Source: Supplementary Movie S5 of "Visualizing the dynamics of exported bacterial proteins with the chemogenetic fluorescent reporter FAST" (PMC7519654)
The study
The authors fuse the small reporter FAST, which makes an added dye (fluorogen) fluoresce when it binds, to bacterial surface proteins, and test whether it can be used to follow them in living cells.

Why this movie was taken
It is one of a set in which drugs acting on the cell wall machinery are added to growing bacteria. E. coli MG1655 carrying intimin-FAST (the outer membrane anchoring part of intimin fused to FAST) come from a late exponential culture and sit on an LB agarose pad with 1 µg/mL mecillinam, an antibiotic that inhibits the peptidoglycan cross-linking enzyme PBP2. The pad also holds 20 µM HBR-3,5DM, a fluorogen that crosses membranes, so FAST in any compartment can light up. Left: TIRF fluorescence (green, intimin-FAST), which excites only about the first 200 nm above the coverslip. Right: brightfield reconstructed from a z-stack, cells light on grey. One frame every 3 min; clock in h:min, 00:00 to 02:18. Scale bar 5 µm.

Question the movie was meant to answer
During exposure to this dose of mecillinam, what happens to the cells and to the distribution of the intimin-FAST signal over time?

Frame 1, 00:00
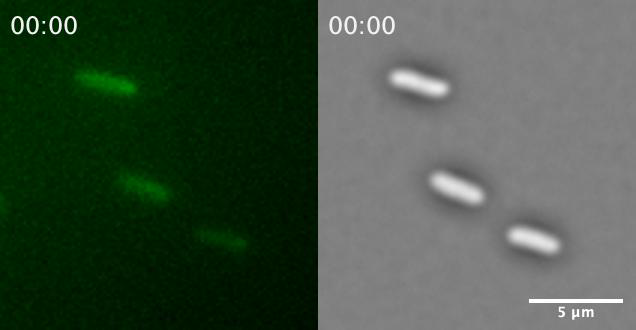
Three E. coli cells are still normal rods, each about 3 µm long and 1 µm wide with smooth sides and rounded poles, so mecillinam has not yet visibly altered their shape. A rod keeps its width because the elongation machinery, in which PBP2 cross-links new peptidoglycan made with its partner RodA and guided by MreB filaments, builds the side wall evenly around the cylinder. Division uses a separate enzyme, PBP3, at midcell. Mecillinam blocks PBP2 specifically, so the experiment asks how cells grow when side-wall synthesis is impaired, and where an outer membrane protein ends up as they do. In other work, such cells widen and become rounded.

Intimin-FAST is made in the cytoplasm, crosses the inner membrane through Sec, and is inserted as a β-barrel into the outer membrane by the BAM complex. Because the fluorogen crosses membranes, the signal may also include protein still in transit. Here intimin-FAST is faint and spread along each cell, with no clear spots or midcell band, as expected for protein distributed over the surface lying against the coverslip. The cells differ in brightness, probably through differences in expression, dye entry or contact with the glass. None shows an obvious constriction.

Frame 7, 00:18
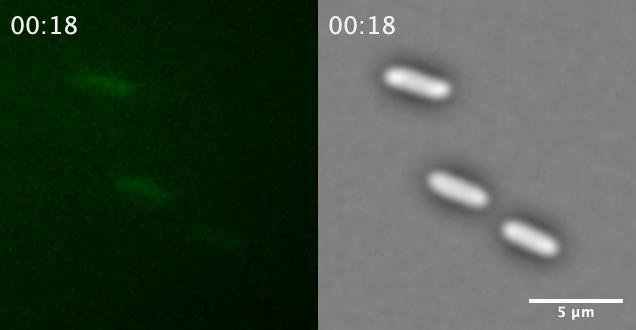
The three cells grow despite mecillinam, and they have already begun to widen: in 18 minutes each gains roughly a tenth in length and about a tenth in width, so its outline covers about a quarter more area. The sides stay smooth and none constricts. PBP2 inhibition does not abolish the rod at once, because the existing cylindrical wall persists while new material is added; the steady gain in girth in all three cells is probably the first sign of side-wall synthesis that no longer holds the width. Cells from a late exponential culture entering fresh medium may also widen a little, so the drug's share is uncertain this early.

Intimin-FAST fades steadily in all three cells, losing more than half its brightness and sinking almost to background in the dimmest, without gathering at poles or midcell. Growth by a quarter would dilute the protein far less, so dilution alone cannot explain the loss. Photodamage, less bound fluorogen or a shift out of the thin TIRF layer could contribute. A FAST tag exchanges its fluorogen rapidly, but the tag itself can also be damaged by light (PMC5615068), so the dimming does not by itself show that intimin is lost from the envelope.

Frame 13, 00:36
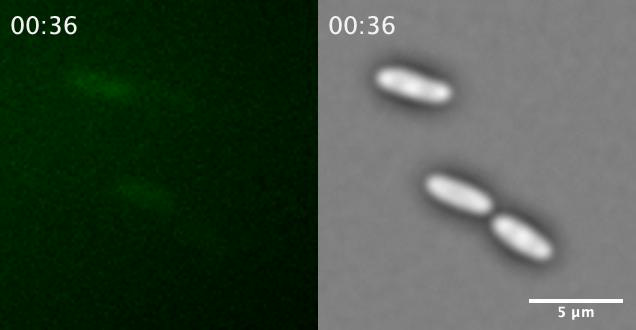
The cells keep putting growth into girth as well as length: each is about a tenth longer than at 00:18, and widths rise by a tenth or more, most in the lowest cell, which gains about a fifth and becomes plumper. The widening seen in the first 18 minutes is therefore sustained, which fits PBP2 inhibition. With fewer cross-links made by the elongation machinery, wall growth is probably less well confined to lengthening a fixed-width cylinder. The change is gradual and the cells are still rods, probably because much of the wall built before treatment remains.

None of the cells has a clear constriction. The narrow gap between the two lower cells is not a division site: separate neighbours have come almost pole to pole as they grew and the lowest shifted toward the other.

Intimin-FAST stays diffuse. In the upper cell its brightness falls by only about a seventh while the cell's area grows by a quarter, so spreading over new envelope could now account for the fade there. The middle cell dims more, and the lowest sinks nearly into background. That cell keeps enlarging, so its dimming does not mean it has died or lysed.

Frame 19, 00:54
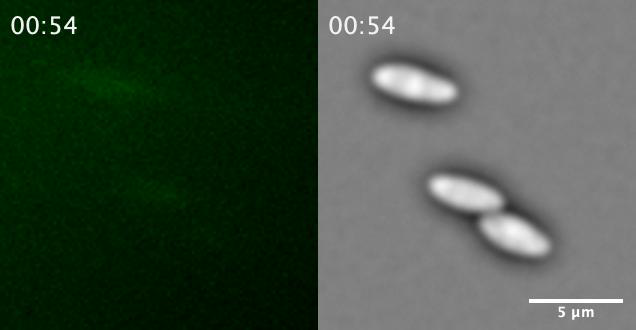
PBP2 inhibition is now clearly changing cell shape, and girth outruns length: the three bacteria widen by about a fifth but lengthen by only about 6-11%. They widen most at the middle, while their ends stay narrower. The lowest cell has become spindle-like, and the upper one is thicker along one half than at its other end. This pattern fits the known biology of the wall: polar peptidoglycan is nearly inert and keeps its old curvature, whereas new material enters the side wall, where impaired elongation synthesis probably no longer holds the width constant. The smooth, gradual swelling, without a local bleb or burst, indicates that the wall still contains turgor.

The two lower cells, end to end at first, press together as they grow, then their poles slip past each other and overlap. None is constricting.

Intimin-FAST fades further but stays diffuse, with no enrichment at the widening midcell. In the upper cell the fade is again no larger than its growth in area. As cells round up, less envelope may lie within the TIRF layer, adding to dilution and bleaching.

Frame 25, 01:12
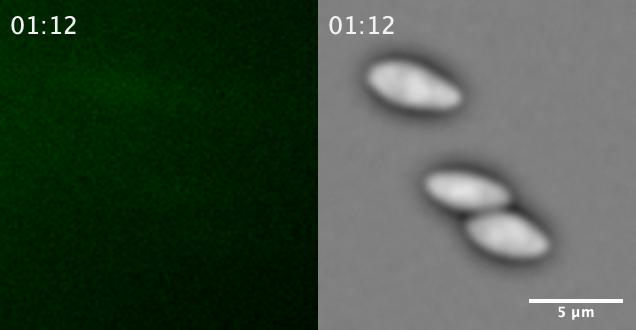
Swelling continues to outpace lengthening: each cell gains a tenth or less in length, while the upper and lowest widen by roughly a quarter and the middle one by about a seventh. Volume is therefore still rising quickly, so biosynthesis continues under mecillinam. The extra envelope goes increasingly into girth, as expected when peptidoglycan insertion continues with PBP2 inhibited. In other work, such expansion is attributed to class A enzymes such as PBP1b that act outside the elongation machinery, and cells lacking PBP1b lyse early under the drug (PMC5549755).

The lowest cell becomes lemon-shaped. The upper one becomes pear-shaped, keeping one narrow end, perhaps because more old, inert wall remains there. Swelling is steady, without bulges or lysis.

No cell constricts, although all have enlarged greatly since the start. In other work, extra FtsZ lets E. coli survive without its elongation machinery (PMC5549755), so a shortage of FtsZ for the larger girth could be holding division back; nothing here reports FtsZ. The two neighbours slide further alongside each other as they grow.

Intimin-FAST survives only as a faint haze at the upper cell and is almost lost at the others, too weak to reveal any redistribution.

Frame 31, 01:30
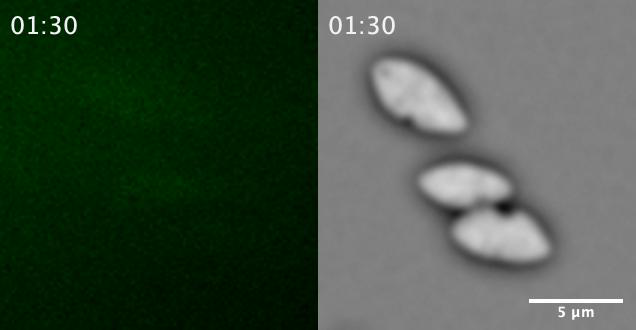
The cells have grown too wide for a rod and now indent on one flank while swelling continues. The upper cell reaches about 2.4 µm across, the lowest about 2.2 µm and the middle one about 1.9 µm, and all still lengthen, the lowest most. From about 01:20 a shallow dent appears beside one end of the middle cell, facing its neighbour, and the gap between the pair deepens as the lowest cell's wall dips inward. The upper cell then develops its own notch, between about 01:24 and 01:30, as it starts to turn. Because that cell touches no neighbour, contact alone cannot explain the notches.

They may be lopsided division attempts: in other PBP2- or RodA-deficient E. coli, FtsZ often forms arcs that constrict one side. Alternatively, excess membrane may be folding inward, as reported in similarly wide mutants. A small dark spot that forms inside the upper cell's broad pole, well away from its notch, could be such a membrane body. FtsZ and the inner membrane are unlabelled, so this stays open. Nothing separates or lyses.

Intimin-FAST is a faint haze at the upper cell and is slightly more visible again at the middle one, with no detectable concentration at the notches.

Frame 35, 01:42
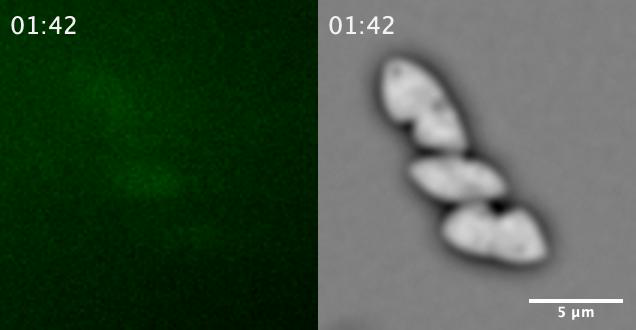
The one-sided indentations are becoming deep clefts in two of the cells, which favours lopsided division over passive dents. In the upper cell the notch cuts steadily inward, reaching roughly a third of the way across and marking off a narrower lobe, while the cell stops gaining length. From about 01:39 a dark spot appears near the opposite flank, almost directly across from the notch, perhaps the start of ingrowth there. Such spots are not confined to division planes, however: the one in this cell's broad pole persists, and another shows briefly in the lowest cell away from its notch. Internal membrane folds or vesicles are therefore equally possible. The lowest cell's notch also deepens, and its opposite wall now dips slightly. An incomplete FtsZ arc driving PBP3, which mecillinam spares, would probably produce this, but inward membrane folding remains possible. The middle, slimmest cell's dent does not deepen, and no cell separates or lyses.

The upper cell also turns, bringing its narrow pole against the middle cell, which tilts as the group crowds together.

Intimin-FAST recovers modestly and diffusely, becoming just detectable in the lowest cell. Continued synthesis and export, or closer contact with the glass, could explain this; irreversible bleaching alone cannot. It is not enriched at the clefts.

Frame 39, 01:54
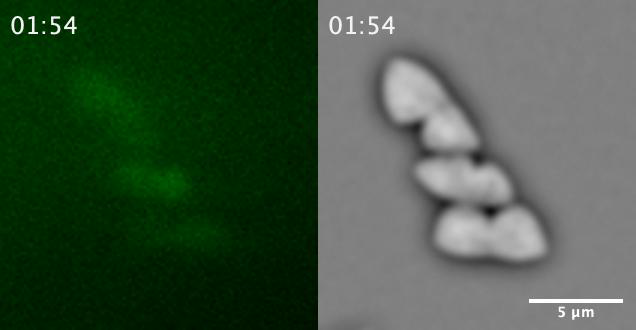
All three cells are now constricting, mostly from one flank, which strengthens the case for lopsided division. The lowest cell changes most: its cleft sharpens while the opposite wall dips more clearly, so two nearly equal lobes share a waist that narrows to little more than 1 µm. The upper cell's cleft persists as its narrow lobe extends, and its opposite flank flattens. The middle cell, whose earlier dent stalled, forms a new notch from about 01:45 on the flank facing the upper cell, just beyond that neighbour's pole. This notch lies roughly opposite the old dent, so the two may mark one division plane. Pressure from the neighbour might contribute, but similar clefts elsewhere suggest local PBP3-driven septal synthesis, probably along incomplete FtsZ arcs. None has separated.

The upper cell's dark spot across from the cleft weakens to a faint patch but stays in line with it, on the flank that is flattening, which keeps ingrowth there plausible. The spot in its broad pole fades away without any constriction nearby, so the spots alone are weak evidence.

Intimin-FAST brightens in all three cells, most in the middle one, especially in the lobe beyond its new notch, without marking any cleft. Renewed export and insertion could explain the rise, but closer glass contact or more bound fluorogen could too.

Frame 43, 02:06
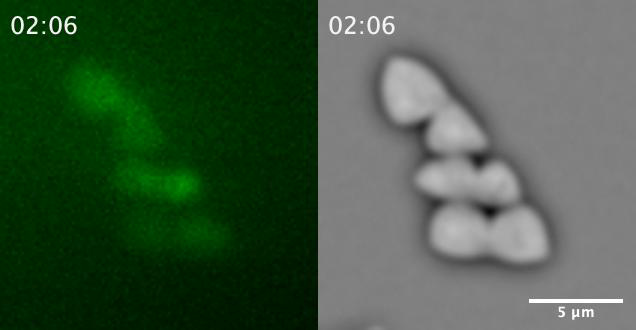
Division is advancing in all three cells, and the partition is becoming two-sided, which strengthens the case for septal ingrowth over passive folding. The upper cell's bridge narrows as its cleft lengthens, and by 02:06 its previously flattened opposite flank begins to dip. The lowest cell's two lobes round up around a tighter waist, while the middle cell's notch deepens mainly from one side. PBP3 and its partner FtsW, spared by mecillinam, are probably building the septa, with FtsZ arcs perhaps extending further around the circumference. Growth has not stopped: each cell lengthens by about 7-10% in 12 minutes while its widest lobe broadens by only about 5% or less. New envelope therefore now goes mainly along the axis between the future daughters, as expected if septa and new poles take up much of it. No lobes clearly separate.

Intimin-FAST brightens steadily in every cell, most in the upper cell's broad lobe and the middle cell's lobe beyond its notch. The signal follows the lobes, and the lowest cell's waist stays dimmer, so no septal enrichment appears. Continued export may contribute, but the sharper fluorescent outlines suggest that closer glass contact or better focus also does.

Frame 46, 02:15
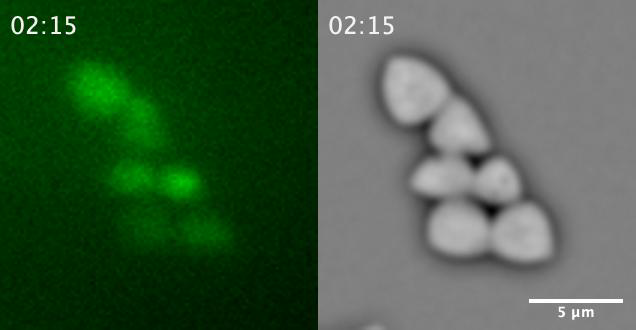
All three cells are close to completing division into stout, rounded daughters: mecillinam has stopped them keeping a rod's width but not building septa. Each cell is now two distinct lobes joined at a narrow contact. The lowest cell's waist narrows from both flanks, and the middle cell's smaller lobe rounds up fastest. The cells keep growing, their outlines gaining roughly 4-8% in area in nine minutes, so septal ingrowth and pole shaping proceed on top of continued growth. The lobes stay touching. Complete separation would also need amidases to split septal peptidoglycan and Tol-Pal to help draw in the outer membrane, and brightfield cannot show whether the cytoplasms are already sealed off.

Intimin-FAST keeps brightening, most in the upper cell's broad lobe and the middle cell's smaller lobe, while the lowest cell gains little. The continuous signal across the middle cell breaks into two patches, and the other junctions are dim. The constricting envelope probably curves away from the glass there, so TIRF cannot exclude intimin at the septum. A small dark spot in the middle cell's rounded lobe, only faint before, sharpens by 02:12 and could be a membrane fold or a focus effect.

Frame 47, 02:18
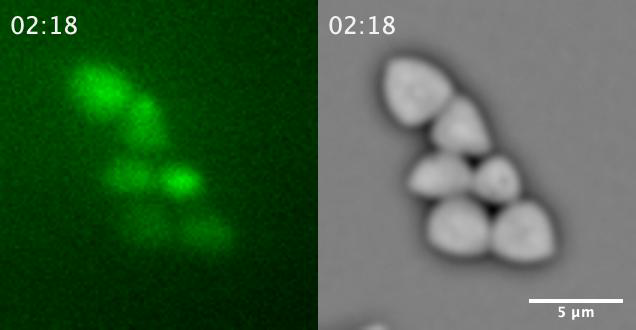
The six lobes hold their shape over these last three minutes, so the cells end as three pairs of stout, rounded daughters, still touching and without lysis. Division has run almost to completion with PBP2 inhibited, consistent with PBP3-driven septation being spared. Whether the daughters' cytoplasms are sealed off remains unknown. The dark spot in the middle cell's smaller lobe persists, making a brief focus flicker less likely; an internal membrane fold is possible.

Intimin-FAST jumps by about 30-40% in both lobes of the upper cell and by about as much, nearly 30%, in the middle cell's smaller lobe. The middle cell's larger lobe gains about an eighth, and the dim lowest cell rises by a fifth to a quarter. Three minutes is too short for synthesis and export alone to explain this, and every lobe brightens together while the background rises by about a tenth, so closer glass contact, focus or illumination probably contributes. The signal stays diffuse within each lobe and dim at the junctions. Across the movie, intimin-FAST fades and then recovers while rods become swollen, dividing cells, without visible septal enrichment.

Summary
E. coli keeps a rod's width through the elongation machinery, where PBP2 works with RodA and MreB, and divides with a separate FtsZ-guided machinery using PBP3. Mecillinam blocks PBP2. At 00:00 the three cells are smooth rods about 1 µm wide. They keep growing, with slight thickening already by 00:18 and clear spindle shapes by 00:54. Growth then goes increasingly into girth, reaching about 1.9–2.4 µm at 01:30. The narrower ends probably retain old, inert polar wall. Indentations appear from about 01:20, mostly on one flank. They deepen and become partly two-sided by 02:06, while growth shifts back to length, leaving three pairs of stout, touching lobes at 02:18. No cell lyses. This fits septal synthesis by drug-spared PBP3, although no division protein is labelled. Intimin-FAST is exported and inserted into the outer membrane by BAM (PMC3467248). Its diffuse signal fades until about 01:12 in the middle cell and about 01:30 in the other two, recovers from about 01:20 and 01:36 respectively, and ends brighter than at the start in all six lobes, without visible septal enrichment.

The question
The movie answers the shape question clearly for these three cells: under 1 µg/mL mecillinam they swell from rods (00:00) into spindles (00:54), then broad, notched cells (01:30), and divide almost completely into rounded lobes (02:06, 02:18). There are no untreated cells here, so attributing this to PBP2 inhibition rests on other work (PMC5549755) and on the companion movie at 100 µg/mL, whose cells also swell into ovals and still divide.

It answers the distribution question only partly. Intimin-FAST stays diffuse, without detectable polar or septal accumulation, and is dim at the junctions by 02:18. From 00:54 to 01:30 it is too faint to judge. TIRF samples only envelope near the glass, and the permeant fluorogen cannot separate surface from internal protein.

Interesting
First, division begins mainly from one flank (01:30–02:06), including in the upper cell before it touched a neighbour. Incomplete FtsZ arcs could cause this; inward membrane folding could start the notches. I am moderately confident in arcs. Imaging FtsZ, a membrane dye and a fluorescent D-amino acid together would test it.

Second, all three cells first indent within about ten minutes of each other (01:18–01:27), although the middle cell's lasting notch forms only near 01:45. Division may need enough FtsZ to span a wider cell: extra FtsZ makes the elongation machinery dispensable (PMC5549755). Equally, these short cells may simply need to grow before dividing, since in the companion movie a longer, still narrow cell divides by about 01:00. Confidence is low with three cells. Mild FtsZ overexpression should advance constriction if FtsZ limits it; untreated cells are also needed.

Third, intimin-FAST fades and recovers, ending unequal between cells and between the middle cell's lobes. The companion movies with 100 µg/mL mecillinam and with the MreB inhibitor A22 at 1 µg/mL also fade and recover, so this is not peculiar to this drug or dose. Renewed export could contribute, but glass contact, focus, illumination or fluorogen supply could too; I am confident of the change, not its cause. An outer membrane reference dye, confocal stacks, an impermeant fluorogen and translation block would separate these.

